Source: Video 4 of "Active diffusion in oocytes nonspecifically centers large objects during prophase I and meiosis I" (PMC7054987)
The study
The authors inject passive objects (oil droplets, fluorescent beads) into living mouse oocytes, track them, and compare their behaviour with that of the nucleus and with 3D simulations, to test how the actin-containing cytoplasm acts on objects of different sizes.

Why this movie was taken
It is the short, high time resolution recording of an injected droplet, without actin drug, in an oocyte from an OF1 mouse held in prophase I with milrinone at 37°C. It is a single transmitted-light view with no fluorescent marker. The inert oil (Fluorinert FC-70) is 1.9 times as dense as water; droplets in the study are about 5 to 30 µm wide. In a similar movie the paper identifies a highly refringent object as the nucleolus inside the nucleus; here no label says which round object is which. The caption gives one image every 500 ms for 400 s, but the printed clock runs from 0 to 248 s over about 150 frames (about 1.7 s per frame). Scale bar 10 µm.

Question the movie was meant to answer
Over a few minutes, does the droplet move, and if so, how much, in what manner and with any preferred direction?

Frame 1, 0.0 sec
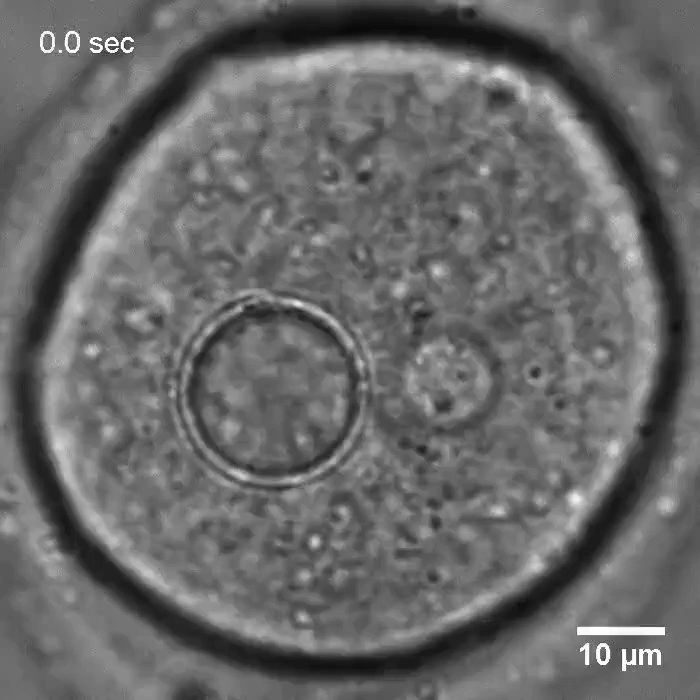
This is a fully grown mouse oocyte, about 70 µm across, held in prophase I because milrinone blocks PDE3A, keeping cAMP high and CDK1 low. In earlier work on such oocytes, Formin 2 and Spire assemble a cytoplasmic actin mesh from Rab11a vesicles that myosin Vb moves; this keeps the cytoplasm agitated and helps centre the nucleus. The experiment asks whether that same medium also moves an object with no nuclear envelope, motors or receptors of its own.

The large sphere, about 22 µm wide, is most probably the oil droplet: it has a sharp, strongly refracting edge and contains no nucleolus, as an in-focus nucleus should. The mottling over it probably comes from cytoplasm above or below. The smaller body beside it, about 10 µm wide, has the size of a nucleolus, but I see no clear nuclear envelope and its interior is granular, so that identity is tentative.

The oocyte looks intact, with a smooth cortex and cytoplasm packed with vesicles and organelles. The droplet is round, so surface tension dominates any uneven force on it, and it sits roughly 10 µm off centre. One frame cannot show motion; because the oil is dense, sinking along the optical axis must also be considered.

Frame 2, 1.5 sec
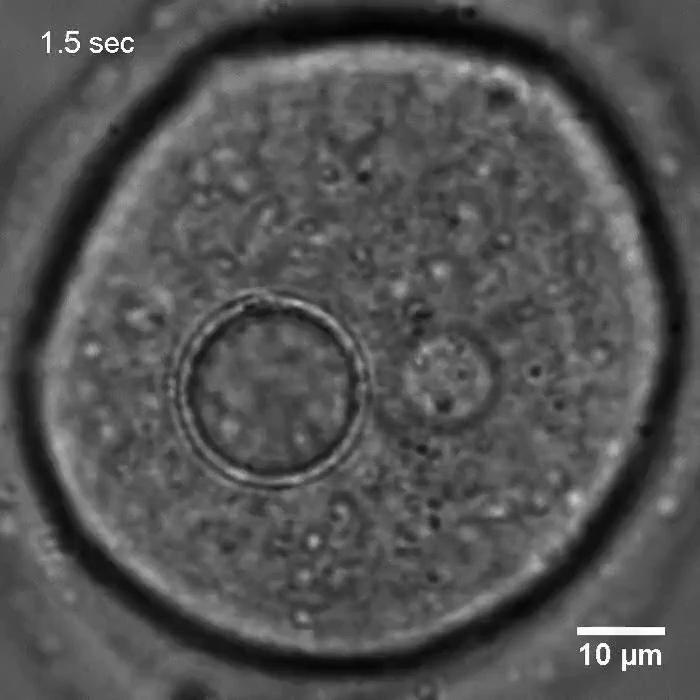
Over 1.5 s the oocyte does not visibly displace the droplet: its outline stays within about 0.3 µm of where it was, and it remains round with the same edge focus, so there is no sign of fast sinking either. The smaller body and the cortex also hold their places, and most of the vesicles between droplet and cortex can be matched one to one. The overall dimming affects the medium outside the cell too, so it is illumination rather than physiology.

This rules out rapid streaming that would carry droplet and organelles along together. It does not mean the cytoplasm is quiet: small organelles may be shifting by amounts too small to separate from image flicker. An object this wide feels many small pushes at once, which probably largely cancel, while viscous drag resists the remainder. Any net motion would therefore have to accumulate over tens of seconds or more.

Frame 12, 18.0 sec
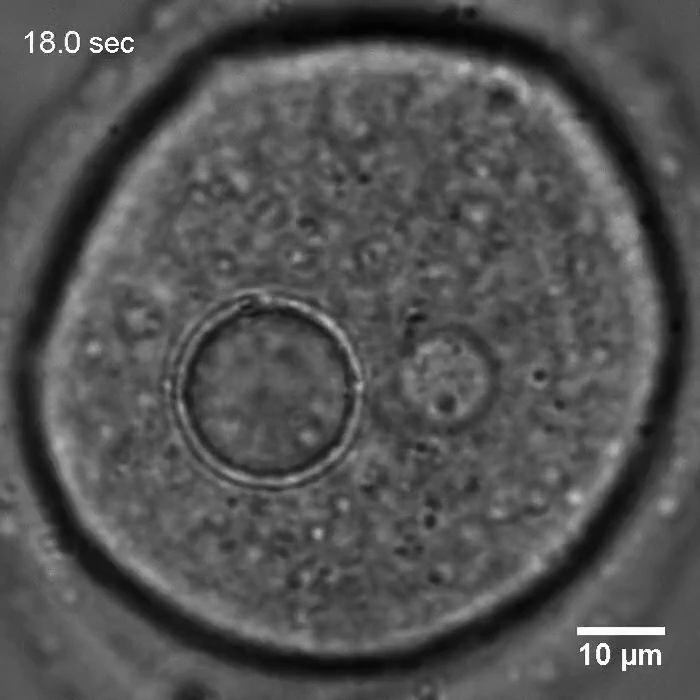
The cytoplasm keeps small organelles moving while shifting the much larger droplet only slightly. Over 16.5 s many vesicles between the droplet and the cortex have moved or left focus and can no longer be matched one to one. The dark granules beside the smaller body have regrouped, and another on its far side has crept about half a micrometre and gained a pale fringe, probably by also moving along the optical axis.

The droplet has crept about 0.5 µm away from the smaller body, toward the nearer cortex, in small steps rather than a jump. The cortex holds its place and the droplet's radius does not change, so neither stage drift nor a focus shift is a likely cause. This first displacement is not centring, but it is too small to establish a direction.

This contrast fits an agitated medium in which drag and averaging of many pushes slow a large object. Actin activity is the likely driver, but thermal motion and microtubule transport cannot be excluded here.

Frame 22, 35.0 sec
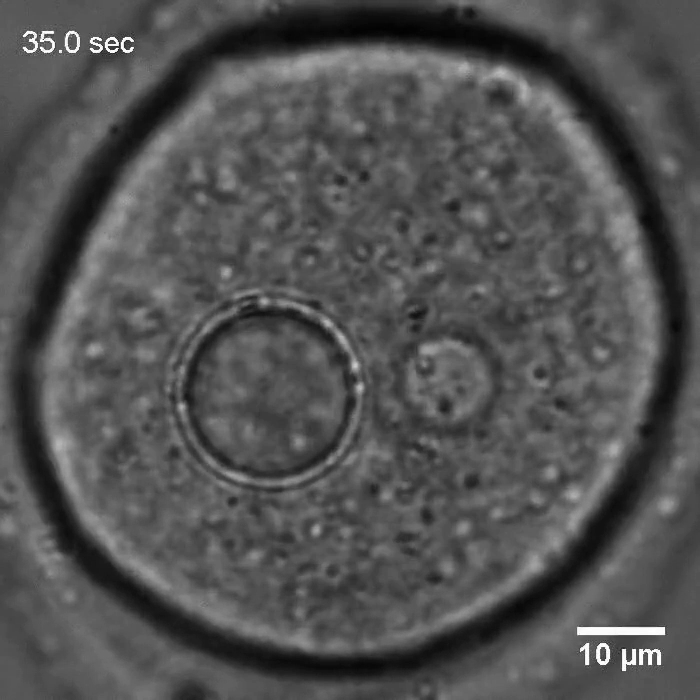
The cytoplasm keeps rearranging at the organelle scale, while the droplet stays put to within about 0.3 µm over 17 s. Its earlier creep toward the nearer cortex did not continue, so that step looks more like a fluctuation than the start of directed transport.

Organelle motion is patchy: a pair of dark granules between the droplet and the far cortex, and one beyond the smaller body, barely shift, while the string of granules beside that body draws into a compact cluster and several others come into focus. Such neighbour-to-neighbour differences argue against bulk flow and fit local agitation in a mesh, although this view cannot identify the motor.

The smaller body gradually shows a small ring-like inclusion near its edge, either a vacuole within it or a vesicle passing above or below. Its identity therefore stays open. The droplet's rim remains round and similarly focused, so sinking is still not evident.

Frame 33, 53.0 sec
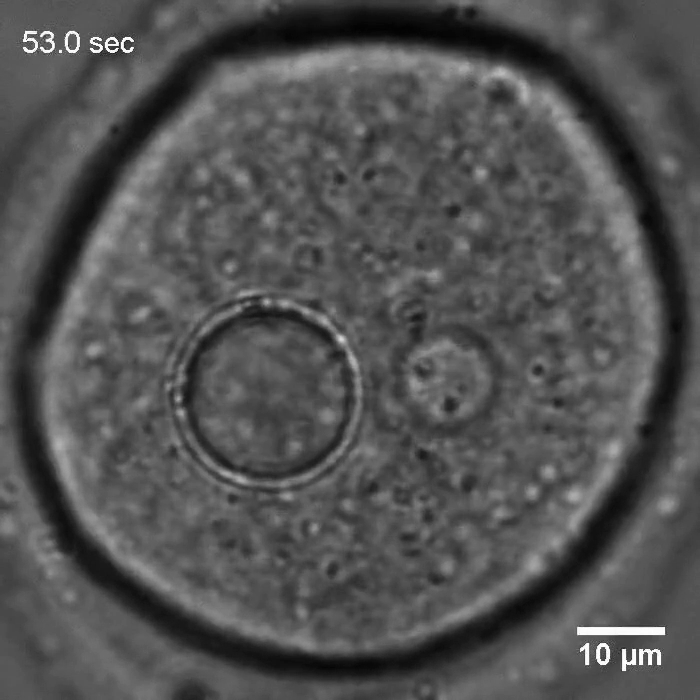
The cytoplasm goes on reshuffling organelles around a droplet that it still does not carry anywhere: over 18 s the droplet's outline stays within about 0.3 µm, with the same round, sharp rim. With no net step in either of the last two intervals, the early creep looks still more like a fluctuation, and sinking remains undetected.

Close to the droplet, organelles move in all three dimensions. A vesicle just outside it turns from a bright point into a ring as it leaves focus, and an irregular bright patch comes into view near the smaller body from about 43 s. Bright spots along the droplet's rim also change, probably as organelles pass against it, so small pushes could reach its surface from several sides.

The granules over the smaller body shift by about half a micrometre while its outline stays put. They therefore probably lie in cytoplasm above or below it, which weakens the vacuole reading.

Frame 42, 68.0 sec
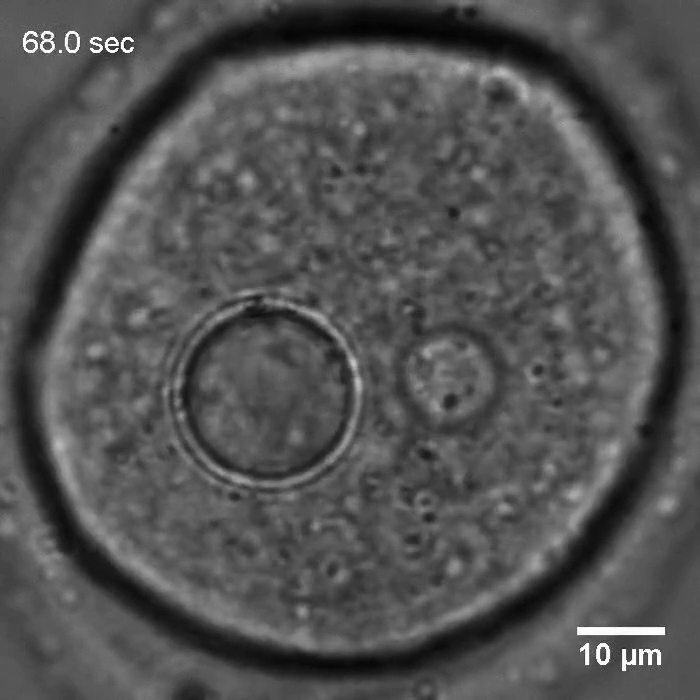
The cytoplasm keeps exchanging organelles around a droplet that barely moves: over 15 s the droplet's outline shifts by less than 0.1 µm, against a steady cortex. The last three intervals together, about 50 s, have carried it only about 0.3 µm, slightly farther from the oocyte centre. The rim's outer fringe becomes slightly more distinct and its bright spots fade, which could reflect a small axial shift or organelles leaving its surface, but it is too slight to show sinking.

Nearby, the irregular bright patch between droplet and smaller body breaks up gradually from about 60 s, and the ring-like vesicles beside the droplet leave focus. Yet a dark granule farther toward the cortex barely moves, so neighbouring organelles are not carried by a shared flow. Some are probably held in the mesh while others are being pushed or transported.

Over the smaller body, the ring-like inclusion fades while a dark granule stays put. Fading fits an organelle passing out of focus, but the persistent granule could be attached or internal, so its identity remains open.

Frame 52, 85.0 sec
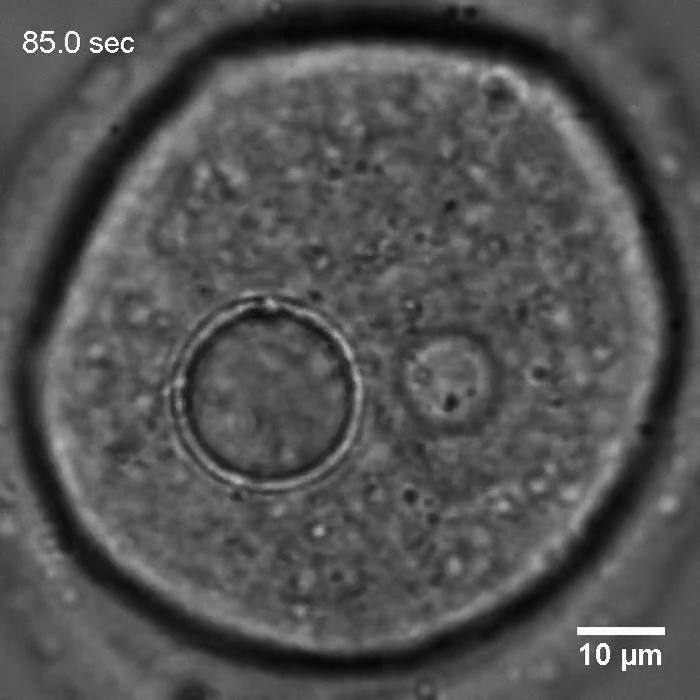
The cytoplasm still turns over organelles faster than it moves the droplet, but the droplet now begins to creep sideways. Over 17 s it shifts about 0.25 µm, nearly at right angles to the line toward the oocyte centre and hardly toward the smaller body, against a steady cortex. Its earlier outward creep has therefore turned rather than reversed, which fits a fluctuating position better than directed transport. A bright spot grows on the rim from about 80 s, probably an organelle passing or pressing against it, and the droplet stays round and in similar focus.

In the cytoplasm beyond the droplet, a ring-like vesicle and a clump of dark granules emerge over several seconds and then persist, while granules beneath the smaller body leave focus early on. The string of granules beside that body hardly moves, so agitation remains local.

A small ring appears over the smaller body from about 76 s near the edge facing the droplet, while its dark granule again stays put. A passing vesicle explains the ring well; the granule may be attached.

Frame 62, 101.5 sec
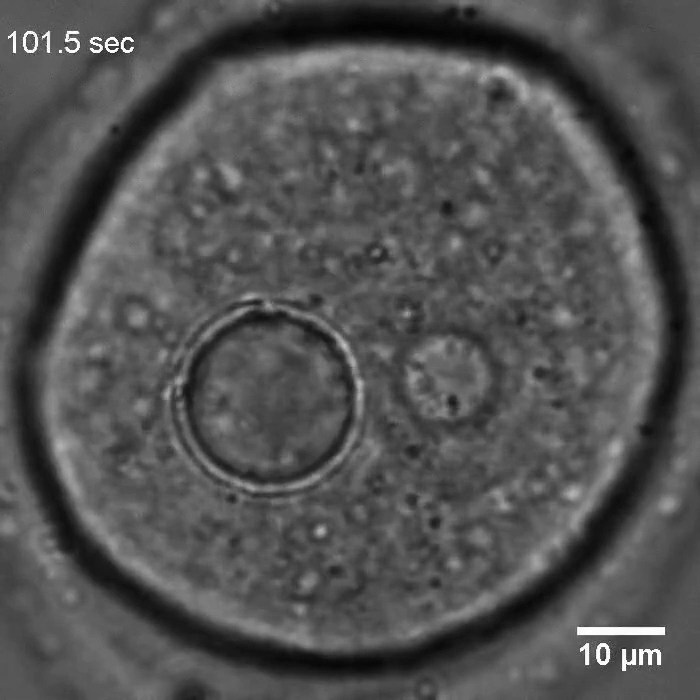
The cytoplasm carries the droplet farther sideways: over 16.5 s the droplet moves another 0.36 µm, again nearly at right angles to the line toward the oocyte centre, against a steady cortex. With the previous interval this makes about 0.6 µm in one direction over 33 s, the most persistent motion so far, yet it brings the droplet no nearer the centre. The rim stays round and in similar focus.

A dark granule just outside the rim, on the side away from the oocyte centre, creeps roughly 0.7 µm along the droplet. Another near the opposite rim instead shifts about half a micrometre in the droplet's own direction. The cytoplasm close to the surface therefore partly follows the droplet and partly slides past it, rather than moving with it as one block. Farther out, a ring-like vesicle sharpens from about 93 s, probably by moving into focus.

Over the smaller body, the small ring and a minor granule disappear by about 93 s, as expected of passing organelles. The main dark granule still remains, which strengthens the case that it is attached or internal.

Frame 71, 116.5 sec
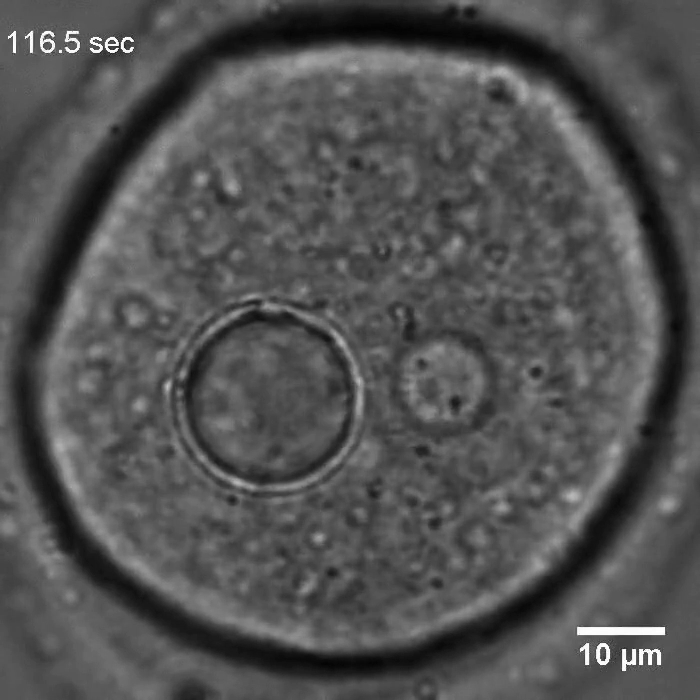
The cytoplasm pushes neighbouring organelles in different directions while leaving the droplet in place: the sideways creep has stopped, and over 15 s its outline shows no net shift beyond about 0.1 µm, with the rim still round and sharp. One dark granule near the smaller body moves about 1 µm away from the droplet, while another on that body's far side moves about half as far toward it. These opposing steps fit local forces in a mesh rather than a shared flow, though they do not distinguish motor transport from active diffusion.

Just beside the smaller body, a compact spot becomes a curved string of dark granules from about 110 s, probably by regrouping and moving into focus.

The smaller body itself may shift about half a micrometre, partly toward the droplet, and its dark surround becomes more distinct, perhaps through a slight axial movement. Its persistent dark granule does not clearly follow, which weakens my earlier case for attachment. A second granule, clear over the body by 110 s, could also lie in overlying cytoplasm.

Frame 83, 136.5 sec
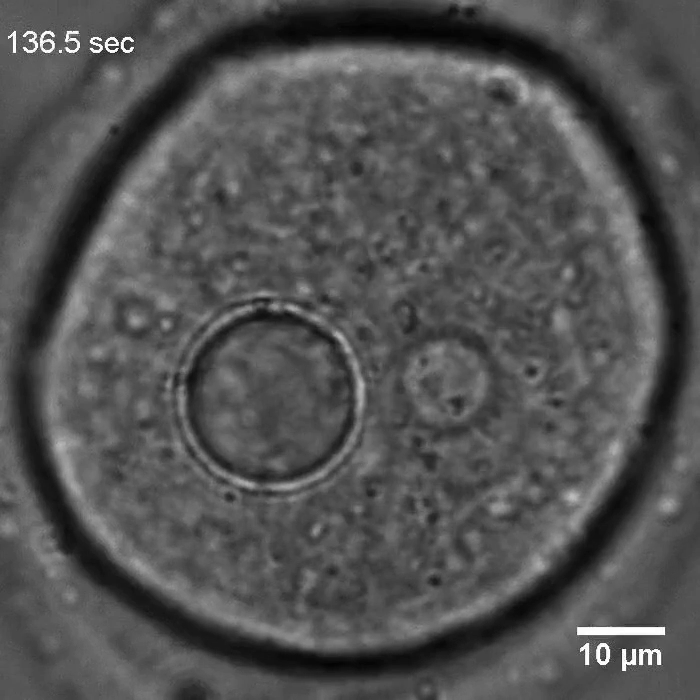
The oocyte keeps rearranging its organelles while the droplet shows almost no net displacement. Over 20 s its outline moves little more than 0.1 µm, toward the oocyte centre. After more than two minutes the droplet lies about 0.9 µm from where it began, having crept first outward and then sideways, and it is about 0.7 µm farther from the centre. Such slow, turning steps fit fluctuations. Weak centring could still be hidden at this timescale.

Around it, bright vesicles toward the far cortex fade gradually, probably by leaving focus. A pair of granules beside the smaller body regroups, and a cluster beyond them becomes clearer. Another dark granule, farther out, hardly moves, and the curved string keeps its place while becoming more compact, so mobility still varies from neighbour to neighbour.

The smaller body loses contrast with its dark surround from about 126 s, probably through a slight axial shift of the body or of material over it. Its two granules stay nearly in place, so attachment again remains possible, but slow overlying organelles would look the same.

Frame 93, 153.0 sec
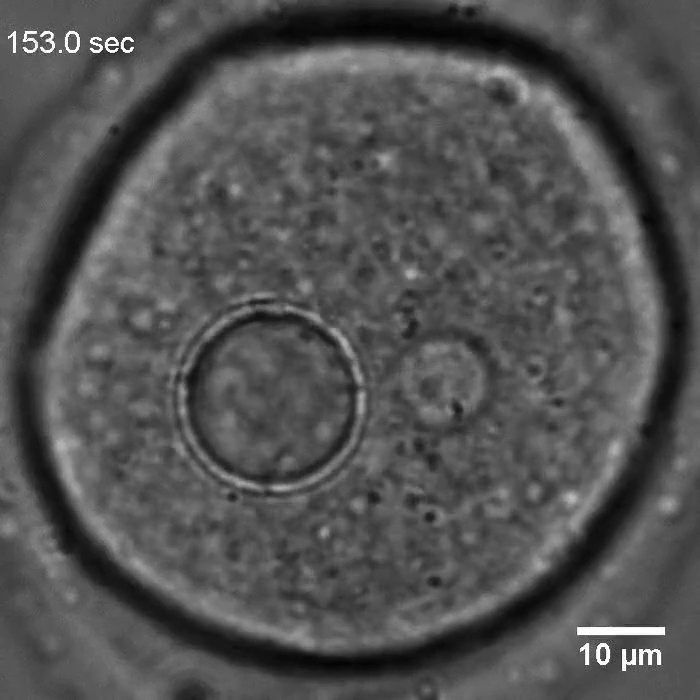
The cytoplasm continues to turn over organelles while the droplet shifts by only about 0.1 µm over 16.5 s. Its rim is still round and sharp, so this interval adds no sign of drift, centring or sinking. The spots on the rim do change: those facing the near cortex fade, and a small one appears on the side facing the smaller body from about 148 s. Organelles are probably exchanging at the droplet's surface, without a resolvable net push.

Near the smaller body, the curved string tightens into a compact dark cluster from about 145 s. A dark granule on that body's far side pales and gains a broader pale halo, probably by moving axially, yet one near the far cortex hardly moves. Mobility therefore remains local.

Over the smaller body, the second granule fades by 153 s, as expected of a passing organelle. The main granule darkens and shifts about 0.7 µm without the body clearly following, which argues against firm attachment.

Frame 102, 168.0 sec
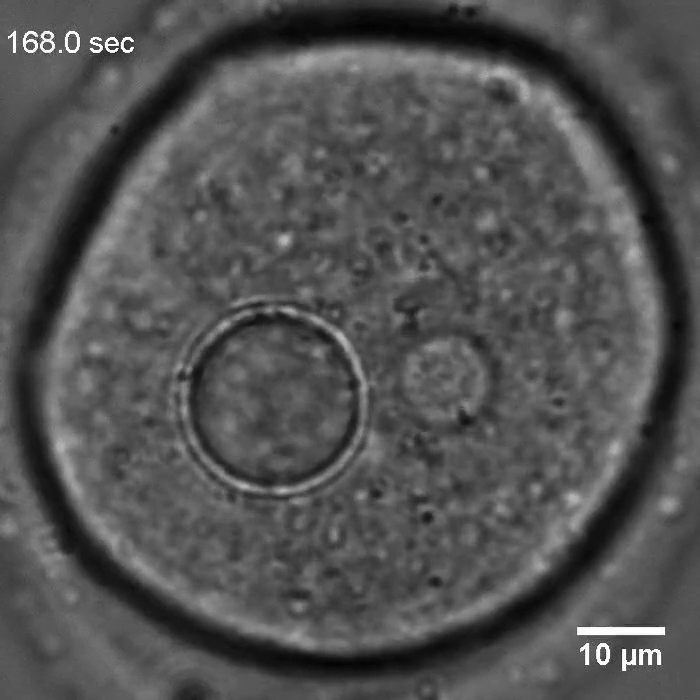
The cytoplasm moves the droplet again after nearly a minute of rest: over 15 s it shifts about 0.4 µm, first sideways until about 161 s and then toward the smaller body. The cortex stays still, but less than 0.1 µm of this lies along the line to the oocyte centre, so it is not yet centring. The rim remains sharp, without evidence of sinking.

One organelle goes farther. The main dark granule over the smaller body creeps about 1.2 µm toward and partly across that body's edge, away from the droplet, while the body stays put. This strengthens the case for an organelle in overlying cytoplasm or sliding along the surface, rather than a fixed inclusion. A dark spot inside the body's outline gives way to fine stippling by about 163 s, probably through a small focal shift or turnover of overlying material.

Elsewhere, a bright vesicle appears beyond the droplet by 158 s and persists as another nearby fades. The compact cluster beside the body spreads, yet a granule near the far cortex hardly moves, so agitation remains local.

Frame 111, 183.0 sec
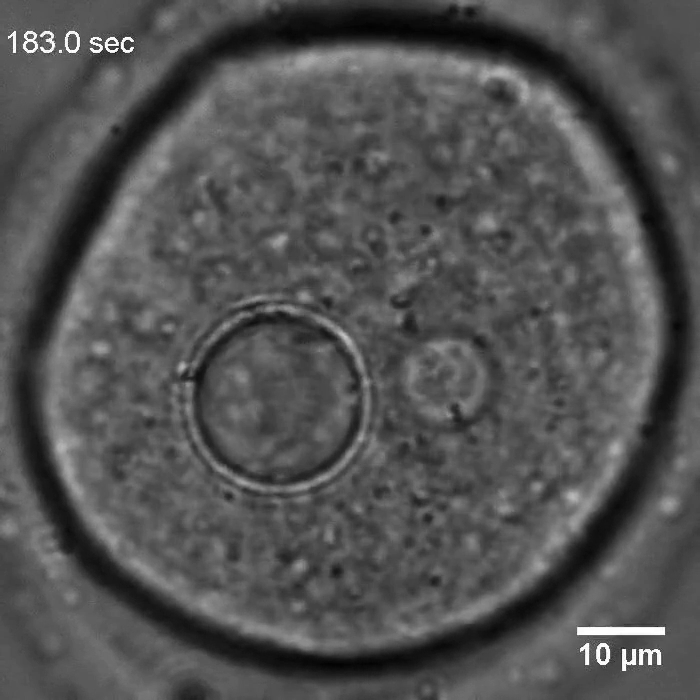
The cytoplasm now lets the droplet creep inward: it shifts about 0.4 µm toward the smaller body and oocyte centre over 15 s, in several small steps, against a steady cortex. Because the previous shift was largely sideways, this is the first clear inward step, and it leaves the droplet about half a micrometre nearer the centre than at 153 s. It could be the start of centring or simply another leg of a random walk.

On the droplet's trailing side, a dark granule at the rim keeps pace with the droplet, moving inward by about as much, while a bright spot develops beside it. This organelle is probably attached to the surface or carried in the fluid next to it, so the droplet does not simply slip past its closest neighbours. The round shape shows no strong local push.

The main granule over the smaller body reverses, moving about 1 µm back toward the droplet, which again fits a loosely held organelle. The body's edge becomes more distinct, probably through a slight axial shift. Nearby, the compact dark cluster separates into two, yet a granule near the far cortex hardly moves.

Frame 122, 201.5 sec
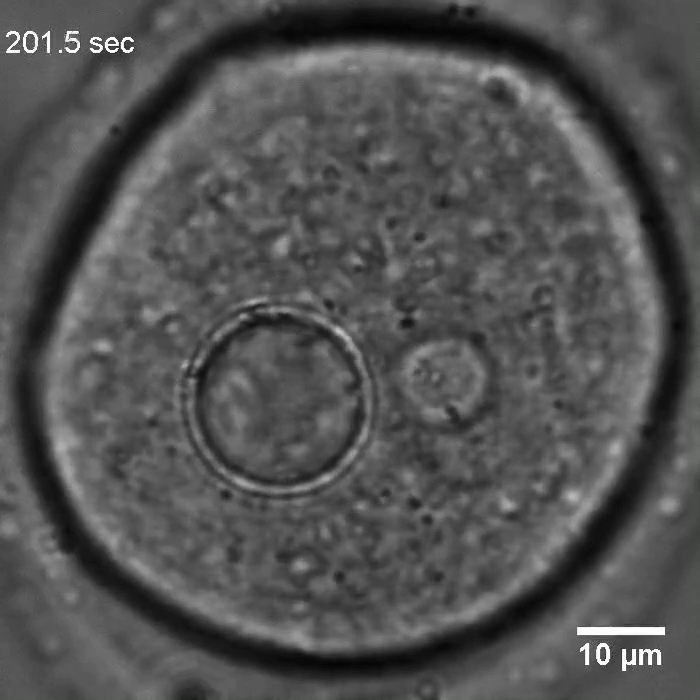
The cytoplasm moves the droplet only a little over these 18.5 s: about 0.2 µm, oblique to the line toward the oocyte centre, nearly all in the last few seconds and against a steady cortex. Less than 0.1 µm of it is inward. Since 153 s the droplet has come about 0.6 µm nearer the centre, still short of recovering its earlier outward excursion. That does not prove centring. If that pace held, the droplet would centre in about a quarter of an hour, whereas nuclei and droplets in such oocytes take hours, so most of it is probably fluctuation, perhaps over a weak bias.

Above the smaller body, two dark granules shift almost 1 µm in the same direction while a third nearby stays put, which fits a local push or a shared patch of mesh.

On the droplet's trailing rim, the bright spot fades and the dark granule becomes hard to separate from the edge, as it would if it stayed on the surface and moved with the droplet.

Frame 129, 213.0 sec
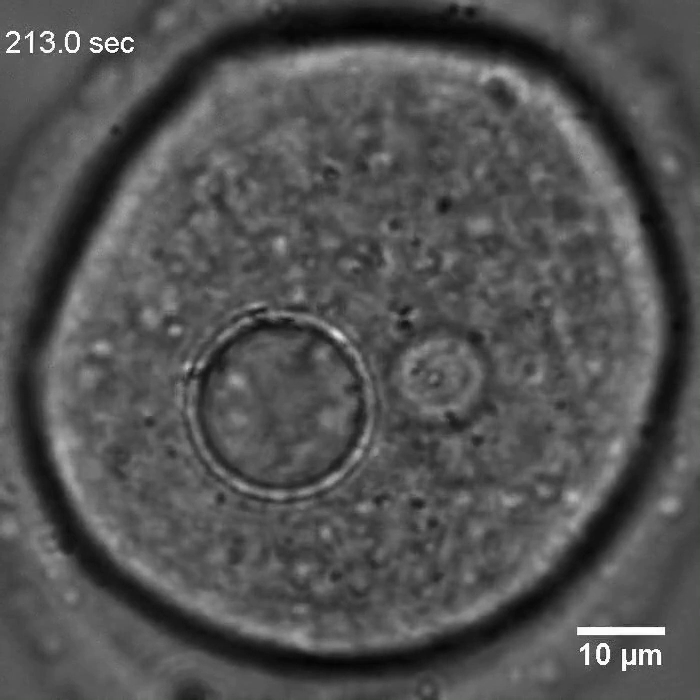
The cytoplasm moves the droplet again, now mostly sideways: over 11.5 s it shifts about 0.5 µm, nearly at right angles to the line toward the oocyte centre and slightly away from it, against a steady cortex. The recent inward motion therefore does not continue, which makes it look more like one leg of a random walk than steady centring; a weak bias could still lie beneath it. The droplet stays round with a sharp rim, so neither a strong local push nor sinking is evident.

The smaller body appears to move about half a micrometre toward the droplet, and its edge and inner ring become clearer, so part of this may be an axial shift. Because the two move in different directions, stage drift or one shared flow cannot explain both.

A bright spot on the rim facing the smaller body strengthens from about 205 s, probably an organelle passing there. Farther toward the cortex, a dark granule comes into focus by 210 s, while the pair above the smaller body regroups only slightly, so mobility remains local.

